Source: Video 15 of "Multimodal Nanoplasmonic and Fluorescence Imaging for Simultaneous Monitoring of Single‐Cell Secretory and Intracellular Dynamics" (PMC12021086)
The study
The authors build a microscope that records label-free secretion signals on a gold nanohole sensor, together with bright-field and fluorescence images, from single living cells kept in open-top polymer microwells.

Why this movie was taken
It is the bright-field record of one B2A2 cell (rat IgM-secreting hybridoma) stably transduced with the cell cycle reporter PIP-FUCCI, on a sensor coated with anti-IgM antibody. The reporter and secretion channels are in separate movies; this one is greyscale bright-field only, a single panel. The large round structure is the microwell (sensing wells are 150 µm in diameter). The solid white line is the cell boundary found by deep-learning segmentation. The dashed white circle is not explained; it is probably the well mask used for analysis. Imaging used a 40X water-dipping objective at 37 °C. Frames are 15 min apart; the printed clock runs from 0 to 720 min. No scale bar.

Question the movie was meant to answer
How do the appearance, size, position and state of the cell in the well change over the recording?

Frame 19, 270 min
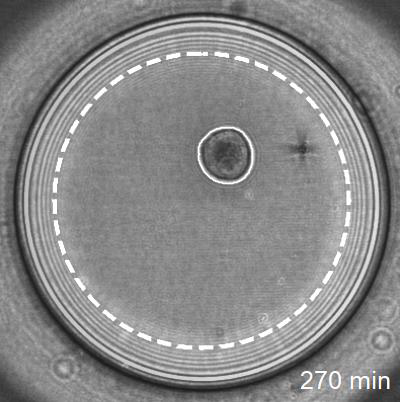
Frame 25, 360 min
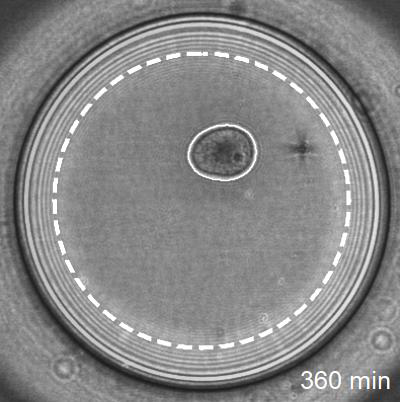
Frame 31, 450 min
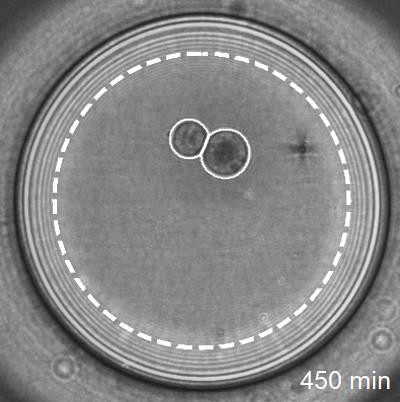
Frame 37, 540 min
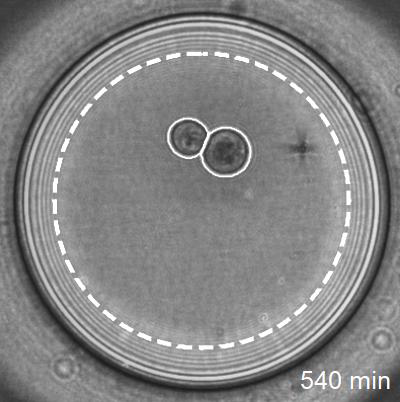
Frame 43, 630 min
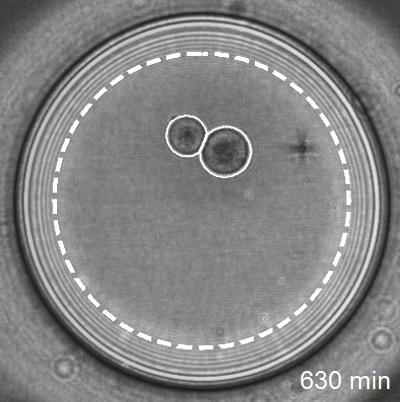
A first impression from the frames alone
Division passes through a chain of three joined lobes and resolves into two unequal bodies. Seen: a near-round cell at 405 min is a bent chain of three lobes with a separate round bleb at 420 min. By 450 min it is two smooth round cells of unequal size. Known: an ordinary division uses one furrow; multipolar spindles, polar blebbing or unstable furrows can give extra lobes. Inference: hybridomas are fusion products and often near-tetraploid, so extra centrosomes and a tripolar division with one regressed furrow are plausible. Violent blebbing around a single displaced furrow would also fit. Only one frame catches the stage.

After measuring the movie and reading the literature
Dividing hybridoma cell briefly shows three lobes
In one filmed division of an antibody-producing cell, a single frame shows a chain of three lobes plus a bleb, and 15 minutes later there are two cells, one about twice the volume of the other; why this happened cannot be settled from the images.

The deciding test is missing: there is no DNA or spindle label and only one frame catches the event. The claim is therefore about one division of one cell, and its cause is untested.

A dividing cell normally pinches once and gives two similar daughters. Here, at 405 min, there is one round cell; at 420 min a bent chain of three lobes with a round bleb; at 435 min two smooth unequal cells. The field is steady to 0.4 px and the bleb site stands out in that frame alone. The bleb also appears in the plasmonic channel. The observation is real, in 1 of 49 frames.

The geminin reporter is concentrated centrally until about 330 min, diffuse from 345 to 405 min, and nearly gone from all three lobes by 420 min. I infer about 60-90 min from nuclear envelope breakdown to anaphase. In HEK293 cells, metaphase averaged 34 min in bipolar and 91 min in multipolar divisions, with overlapping ranges, so this is a hint and no more.

Volume bookkeeping favours the middle lobe joining the larger cell: the small daughter is 0.32-0.34 of the pair, outer lobe plus bleb 0.31, outer plus middle 0.50-0.55, under three assumed shapes. But totals balance only for one shape, the mother measures 25% larger than the pair, and the comparison assumes no cytoplasm flowed between lobes. A near-equal furrow followed by flow therefore remains possible.

I also looked for chromatin as a dark body. The test found an interior body in 9 of 9 whole cells, but in frame 29 only in the outer lobe; the middle and right lobes gave boundary readings, and at wider margins the middle lobe was darker than the outer in contrast. It cannot say whether the middle lobe is only cytoplasm. A single Gem patch in each daughter leans against two nuclei, but blur could merge them. An off-centre, unstable bipolar division remains the best guess, at about even odds.

The inequality lasts: area ratio 1.63 becomes 1.53 after 285 min. One CHO division went from 1.58 to 1.15 in 45 min. No second B2A2 division was available; another B2A2 cell stayed single in 81 of 81 frames.

The paper shows the cell as representative and reports the later death of one daughter, but the passages read do not describe the lobes, and Figure 4f appears to leave that frame out. Anaphase blebs, unstable furrows and re-fusing extra daughters are known. What remains is one more unlabelled example, and a caution about using this division as typical.

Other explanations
Tripolar division with one furrow regressed, about 20%. FOR: three lobes, possible mitotic delay (multipolar HEK293 metaphase mean 91 min, bipolar 34), 2:1 volumes, one daughter died (paper; cause not stated). The middle lobe was not shown to lack chromatin. AGAINST: one Gem patch in the large daughter, though two touching nuclei would not be resolved; multipolar range 16-220 min overlaps bipolar 23-49.
Near-equal furrow between middle and right lobes, then cytoplasm flowing through the open bridge to the right, about 15%. FOR: outer+middle is 0.50-0.53 of volume; the darkest points of middle and right lobes flank this boundary. AGAINST: needs roughly a fifth of total volume to move within 15 min.
Ordinary late-cytokinesis blebbing with symmetric outcome, about 10%. AGAINST: ratio 1.53 after 285 min; the CHO pair fell from 1.58 to 1.15 in 45 min, but that is n=1 and another cell line.
Injury or phototoxicity, about 5%. Displayed SYTOX is near black, 0.2-0.7 grey levels, with slightly higher values in frame 29 (0.74, 0.55, 0.36) that are too small to interpret.
Segmentation or splice artefact: below 1%.

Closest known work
Nearest: PMC3382600 (opened), HeLa under 3-7 um confinement: unequal and three- to five-daughter divisions, some daughters re-fusing. Same: extra division products later reduced, unequal areas. Differs: confinement, HeLa, separate daughters.
PMC2289843 (opened): multipolar mitoses prolonged; poles and chromosomes labelled.
PMC8065111 (opened): polar anaphase blebs are normal in HeLa; pressure imbalance destabilises the furrow.
PMC4444126 (opened): electric fields cause ectopic furrows, blebbing and regression in HeLa; sham cells bleb less.
PMC5691081 (opened): anillin loss gives binucleate cells; weak match.
Left as new: only one unlabelled example in an open-well hybridoma with a cell-cycle reporter. One targeted search found no hybridoma case, which is not proof of absence.

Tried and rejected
Withdrawn: my earlier claim that dark bodies make the middle lobe cytoplasmic; with controls and several margins it failed to discriminate. Dilation-0 volumes returned whole-image regions and were discarded; dilations 1 and 2 agree. Fixed-threshold dark areas marked all lobes. Gem in frame 29 is uniformly low and cannot locate nuclei. Gem patch area as ploidy was rejected because of blur and cell size. Boundary position in frame 30 was ambiguous.

